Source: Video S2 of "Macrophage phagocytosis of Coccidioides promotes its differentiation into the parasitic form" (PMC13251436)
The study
The authors use live imaging in a Biosafety Level 3 facility to follow spores (arthroconidia) of the fungus Coccidioides, alone or with mouse bone marrow-derived macrophages. The fungus is known to grow as hyphae in the environment and as round spherules in a mammalian host.

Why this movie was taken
It is the co-culture condition; a companion movie shows arthroconidia alone. Arthroconidia were added to macrophages in macrophage medium at 37°C, 5% CO2. The strain is probably wild-type C. posadasii Silveira and the ratio probably 1 arthroconidium per 10 macrophages, the defaults for these experiments, but the caption gives neither. One panel, transmitted light through a 40x phase contrast objective, greyscale, no fluorescent marker; host and fungal cells are not colour-coded. Images were taken about once an hour; the printed clock runs from 2024-09-13 17:18 to 2024-09-16 11:53, about 66.6 h, in 66 frames. Images are marked as horizontally flipped. Scale bar 10 µm.

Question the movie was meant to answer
What becomes of arthroconidia, in form, size and timing, when macrophages are present?

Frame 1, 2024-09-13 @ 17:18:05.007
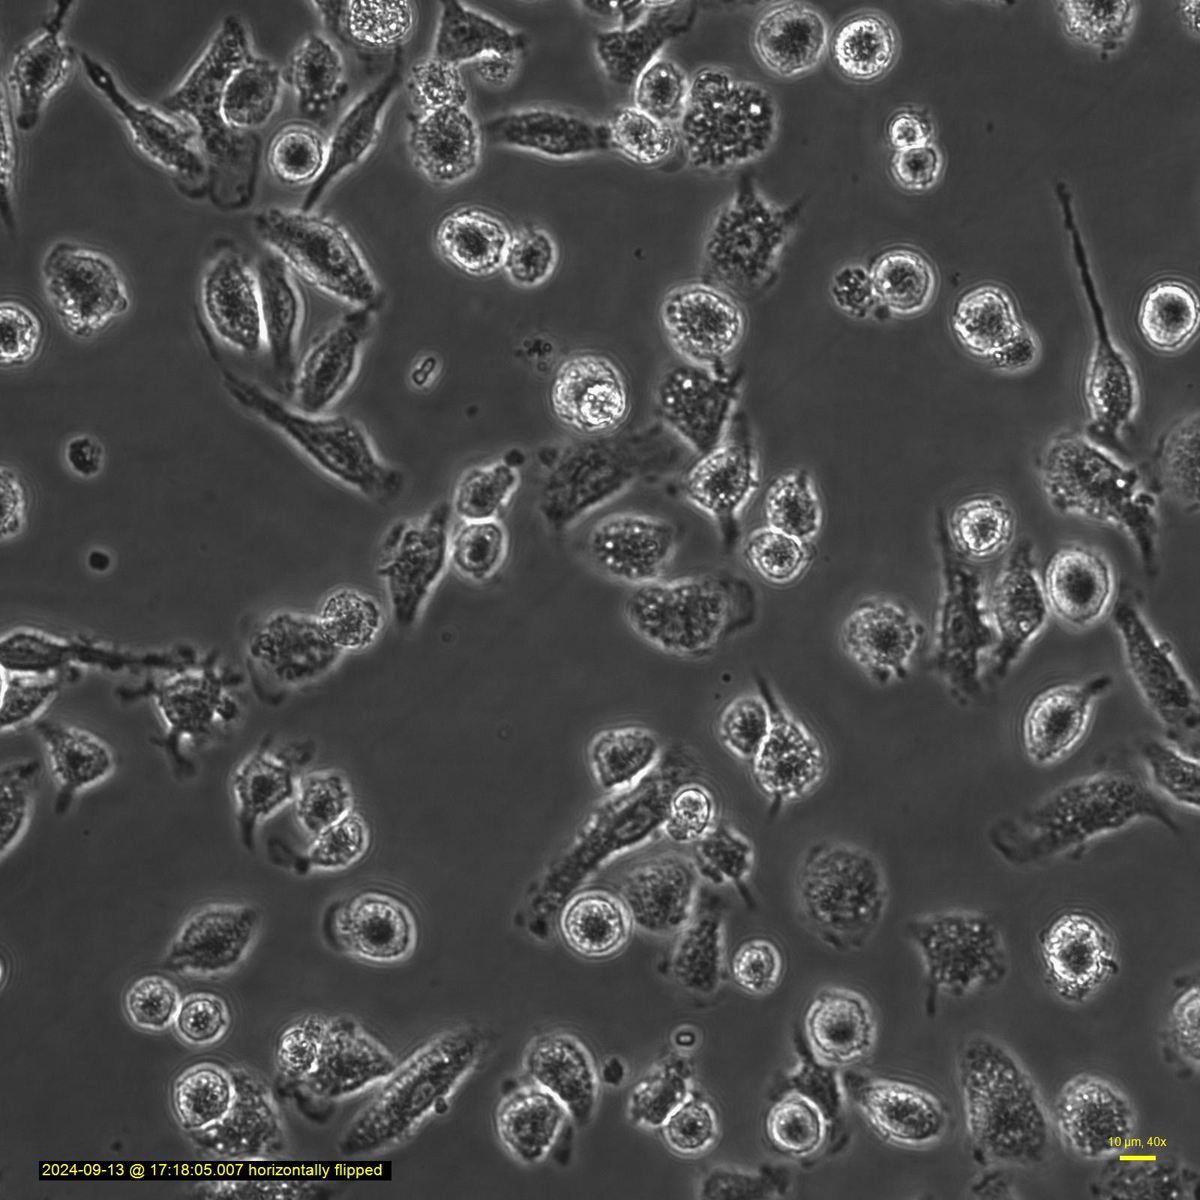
The system pairs a dimorphic fungal pathogen with the phagocyte it meets first in the lung. Arthroconidia are small, barrel-shaped, dormant spores a few micrometres long, released when hyphae fragment. Known from other work, a spore in soil germinates into hyphae, whereas in a mammal it rounds up, enlarges and divides internally into a spherule that later releases endospores. Macrophages normally bind and engulf such particles and try to kill them in phagolysosomes. With macrophages, medium, 37°C and 5% CO2 all supplied, this movie asks which form the spores take, how large they grow and when; the spores-alone companion is needed to separate the macrophages' contribution from that of the medium.

At the start the macrophages dominate. Many are spread or spindle-shaped, with granular cytoplasm and long processes, as adherent macrophages are; others are rounded and phase-bright, perhaps loosely attached, recently settled or stressed. These round cells, roughly 15–20 µm across, are most likely host cells, since spherules should not exist yet. Two small, refractile, sharp-walled bodies lie free between macrophages, one short and barrel-like, the other longer and two-lobed, and are probably arthroconidia. No hypha is evident. Some macrophages hold bright inclusions, but phase contrast alone cannot tell engulfed spores from vacuoles or ingested debris.

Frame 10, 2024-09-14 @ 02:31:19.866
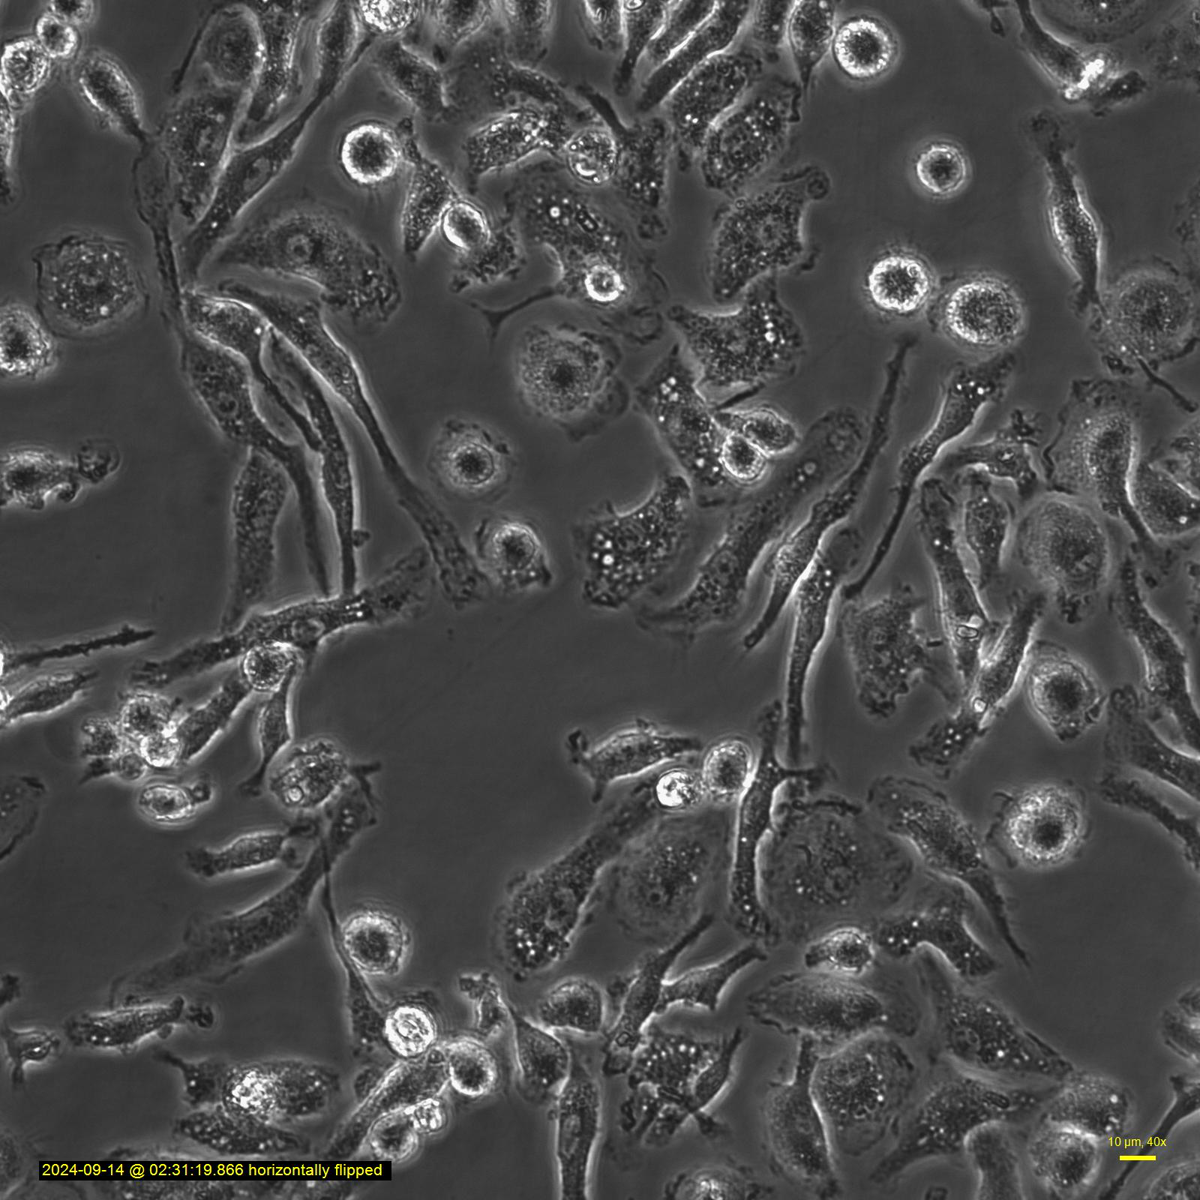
The macrophages are taking up arthroconidia while they settle, spread and crawl, and the fungus shows no outgrowth. Further barrel-shaped spores lie free between cells at 18:19 and 19:21, but sharp-walled bodies also sit within macrophage outlines: an oval about 5–6 µm long in the lower cluster from 18:19, and, around 00:28 to 01:29, ovals and a short barrel beside a clear vacuole in several spindle cells. Their dark, even wall and barrel-to-oval form match the free spores; the smooth bright droplets elsewhere are more likely macropinosomes, lipid or digestive vacuoles. Phagocytosis fits best, although phase contrast cannot fully exclude tight attachment. One spindle macrophage carries a ring-like body about 4 µm across from 19:21 to the present, scarcely enlarging, probably an arthroconidium seen end-on.

Many rounded host cells flatten within the first two hours, consistent with integrin adhesion and actin-driven protrusion. Several later stretch into long spindles, some over 70 µm, and keep changing neighbours, so they are motile and mostly viable. At nine hours neither hypha nor spherule is recognisable, so uptake comes before any visible change of fungal form.

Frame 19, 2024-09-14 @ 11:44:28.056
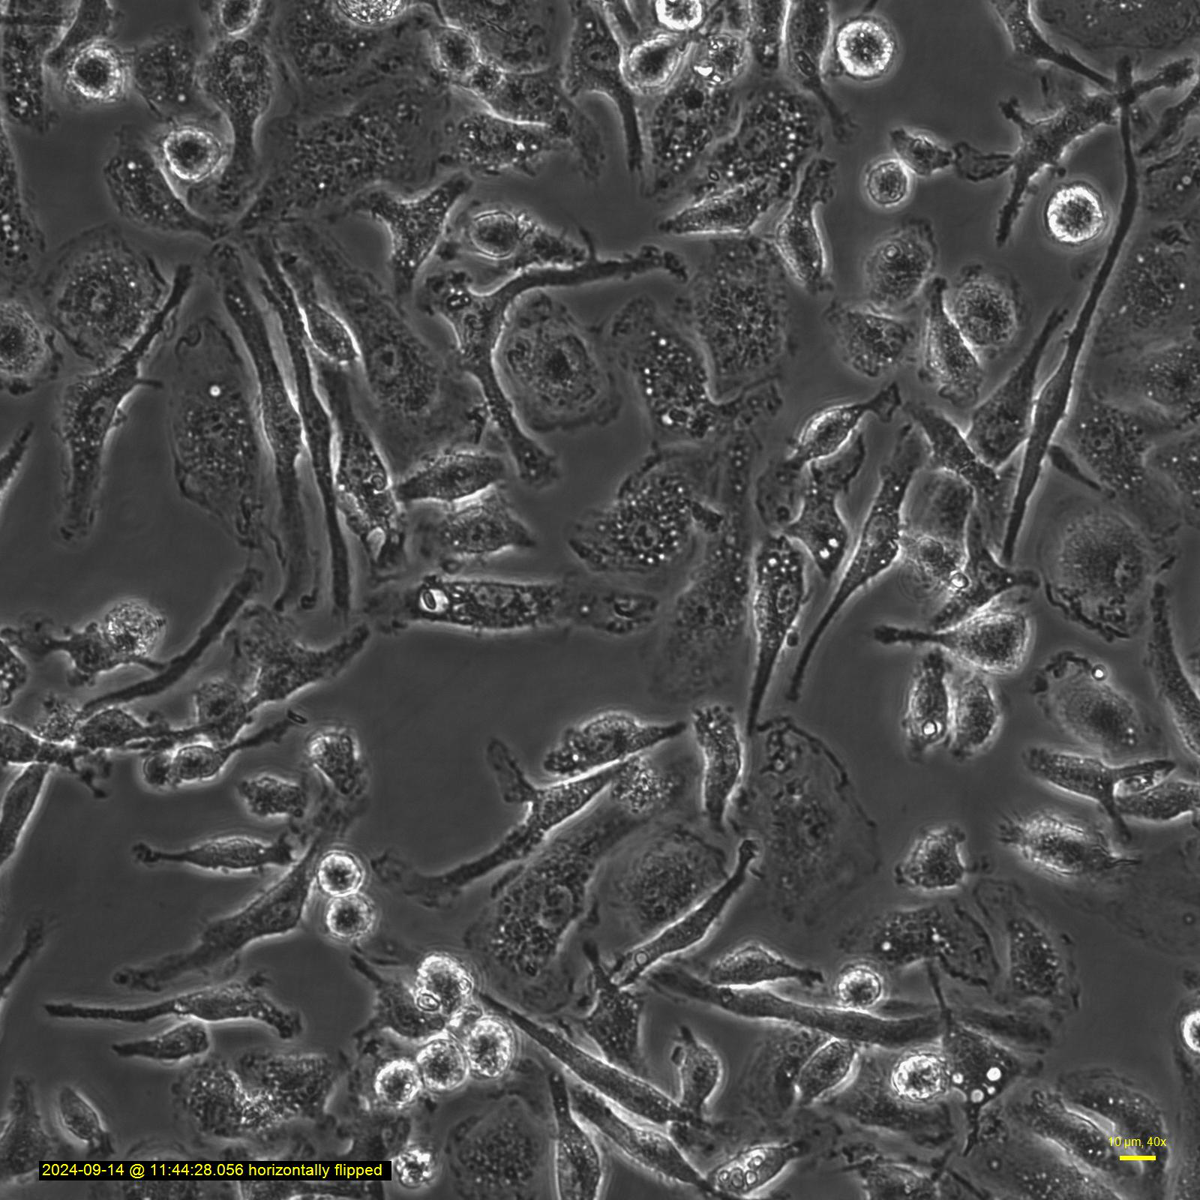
Engulfed arthroconidia are still mostly spore-shaped at 18.4 h, while their host macrophages crawl and divide. A flat macrophage holds a sharp-walled barrel of about 7 by 3–4 µm from 03:32 to about 08:40, and it neither elongates nor sends out a tube. By 10:43 a spindle macrophage displays a thick-walled barrel of about 6 by 3 µm lying loose in a clear, bright vacuole, which is 7–8 µm across by 11:44. A spore inside a roomy phagosome is the best reading, because the barrel and the vacuole around it are resolved separately. A rounded macrophage in the lower cluster repeatedly shows refractile, ring-like inclusions, probably more spores.

Beside a spindle cell, one round, phase-bright cell about 18 µm across becomes two touching cells of about 13 µm between 05:35 and 07:38. Mitotic rounding followed by cytokinesis fits best, since two such daughters nearly conserve the original volume. This helps explain the filling field, and it means a round, bright cell need not be stressed or fungal. Bone marrow macrophages proliferate when supplied with M-CSF, which this medium probably contains.

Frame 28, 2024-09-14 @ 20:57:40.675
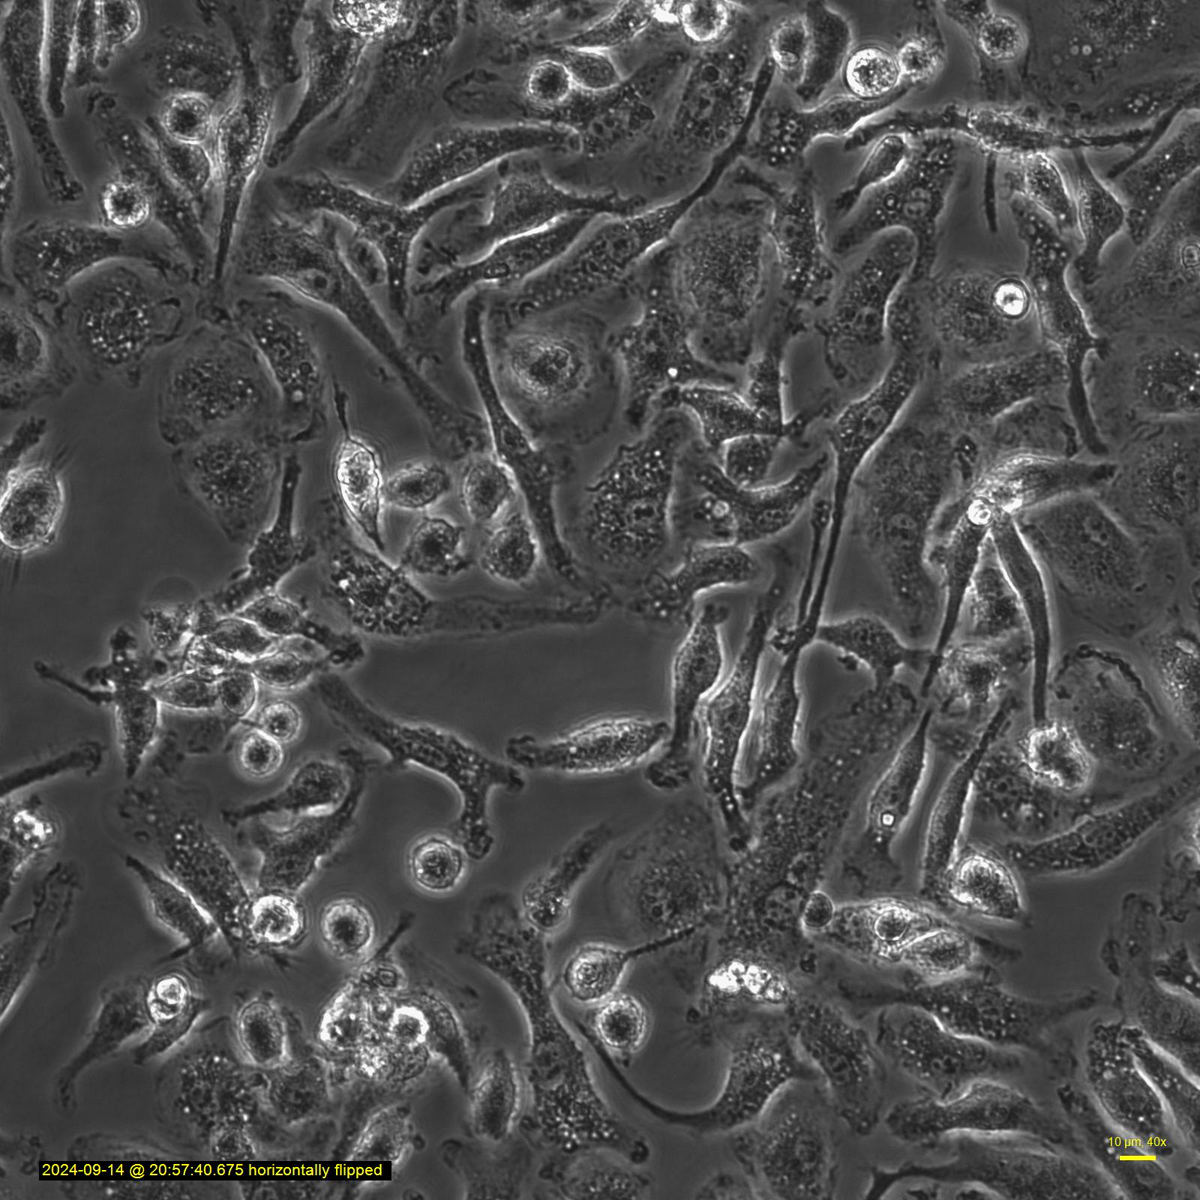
The fungus is beginning to round up inside macrophages, while no hypha has appeared by 27.7 h. The spore loose in the spindle macrophage's vacuole changes from a slim barrel to a plumper body about 5 µm across by 14:49. By 15:50 the bright vacuole has closed and only a dark ring remains; afterwards it cannot be found. It may have been digested, hidden by focus or carried off.

Elsewhere a rounded macrophage shows a sharp inner ring about 7 µm across at 17:53. The host apparently re-spreads into a spindle by 19:56, and the ring inside it reaches about 9 µm by 20:57. Even growth inside a phagocyte fits a spore becoming a young spherule, although a vacuole is not yet excluded. Another spindle macrophage carries a sharp ring of only 3–4 µm throughout, so a spore there is still dormant or contained; the fungal population is not in step.

Macrophages keep crawling and dividing. By 19:56 a cluster of highly refractile globules lies over a large flat macrophage, and by 20:57 it is more compact. Efferocytosis, the uptake of a dying cell, is probable, although lipid or fungal material could look similar.

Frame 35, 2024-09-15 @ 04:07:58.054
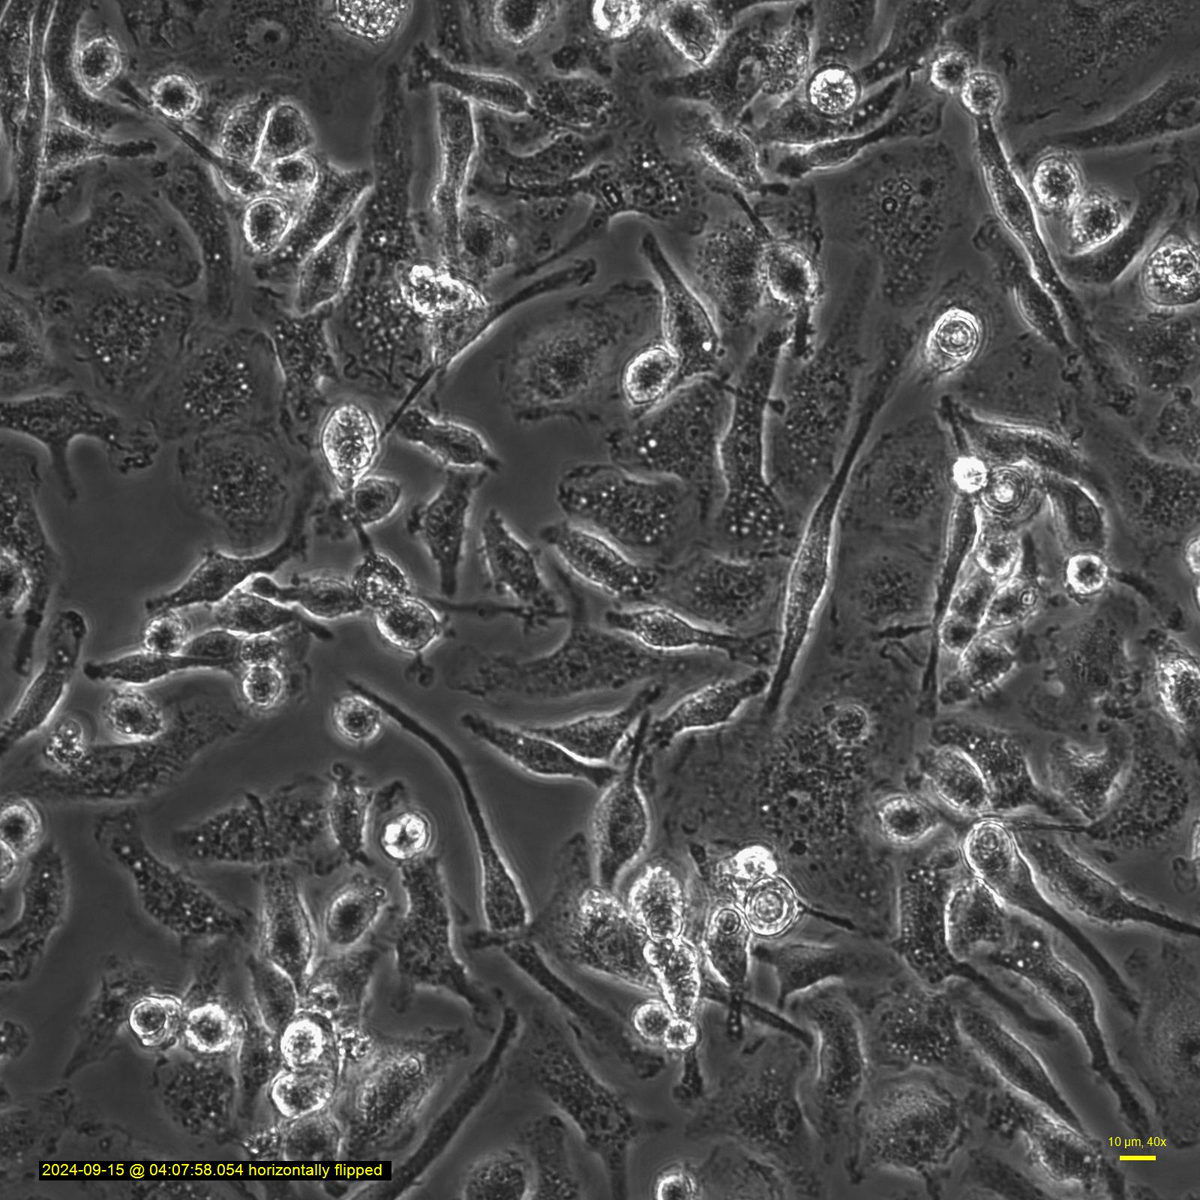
The fungus is now on the spherule pathway, swelling evenly in all directions inside macrophages instead of putting out a hypha. The ring in one spindle macrophage grows from about 9 µm at 20:57 to 10 at 23:00, 12 at 01:03 and 13 at 02:05, as its host rounds around it and is left as a thin crescent with a trailing process. By 04:08 (34.8 h) the nested body is about 15 µm across, with an inner ring near 9 µm that could be a vacuole, a cytoplasmic boundary or an optical effect.

A second ring stays within its host as neighbours shift, growing from about 11 µm at 23:00 to 14 µm by 03:06, and ends at the tip of a long spindle macrophage. A third ringed body appears by 03:06 in another host group. Steady growth of sharply walled bodies makes an engulfed dead cell or ordinary vacuole unlikely. No internal division is resolved.

The host population contains more rounded, clustered cells than before, suggesting aggregation, division or stress, yet many macrophages still crawl and spread. The refractile globules have left the flat macrophage's surface, probably carried off or digested.

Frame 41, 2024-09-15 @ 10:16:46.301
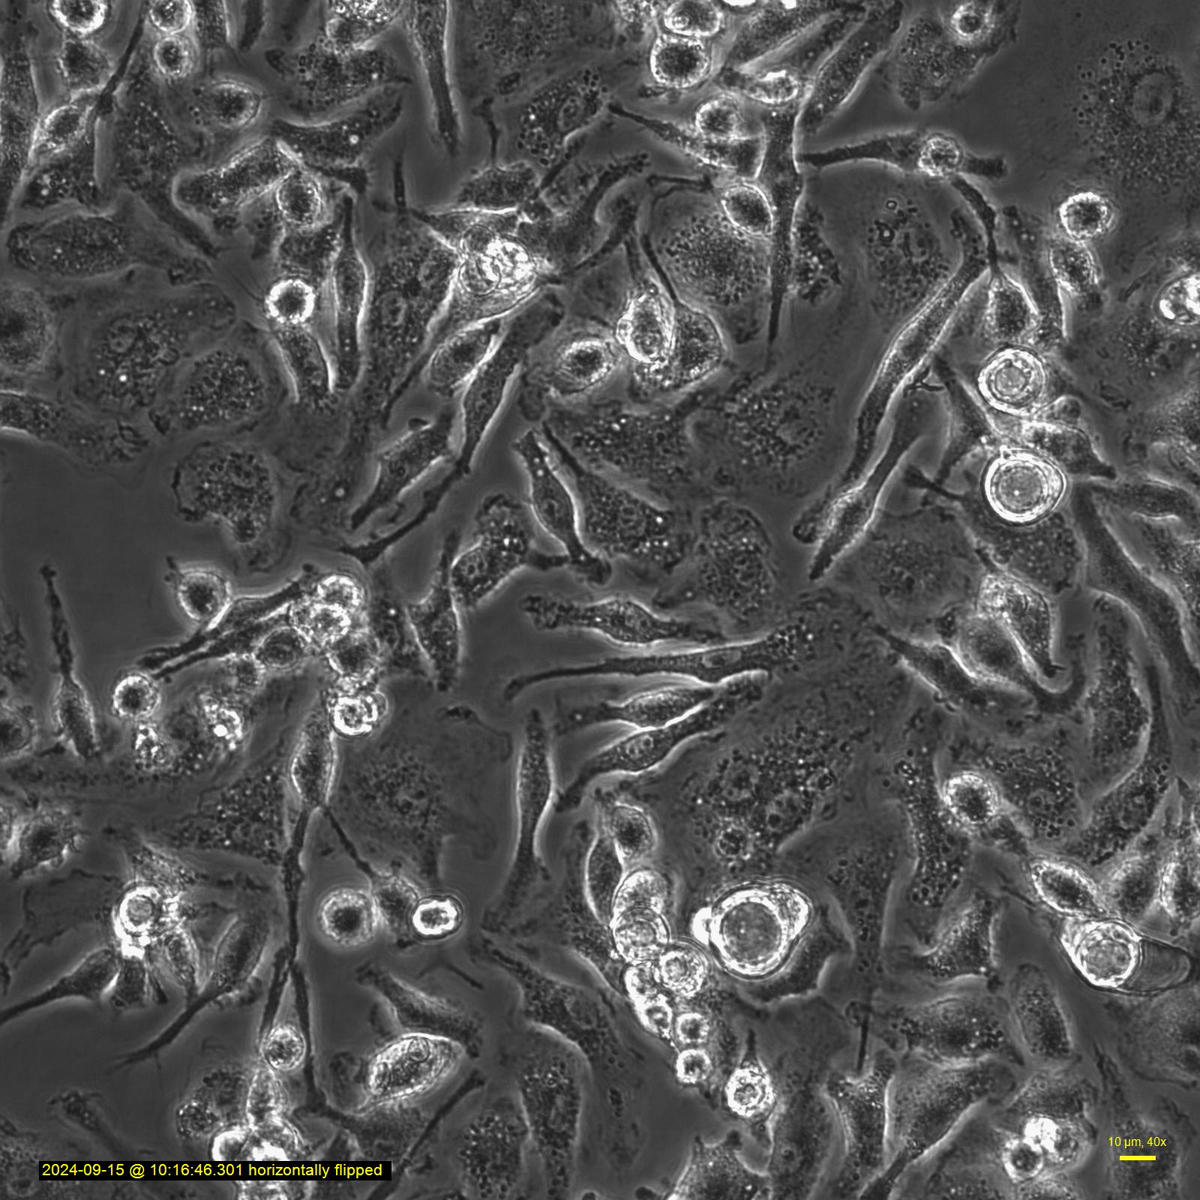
The fungus is now growing as spherules: at 41.0 h several round, thick-rimmed bodies are swelling evenly, and no hypha is recognisable. Two nested bodies seen at 34.8 h persist and enlarge from roughly 13–15 µm to 22–25 µm across their outer outlines, about a fourfold volume increase in six hours. The one at the spindle macrophage's tip, followed throughout, reaches about 18 µm, and a fourth has emerged within or against another macrophage. Such sustained growth makes an engulfed dead cell or vacuole unlikely, strengthening the earlier candidates.

Isotropic wall synthesis and water uptake probably drive the swelling; elsewhere, nuclear division accompanies this stage, but here the granular interiors show no resolved segmentation. Thin, lobed rims hug two of these spherules, probably stretched host cells, though phase contrast cannot separate enclosure from tight attachment. Other macrophages still crawl and spread, so this growth occurs without general host collapse. The smaller ringed bodies chained nearby could be younger spherules or rounded macrophages.

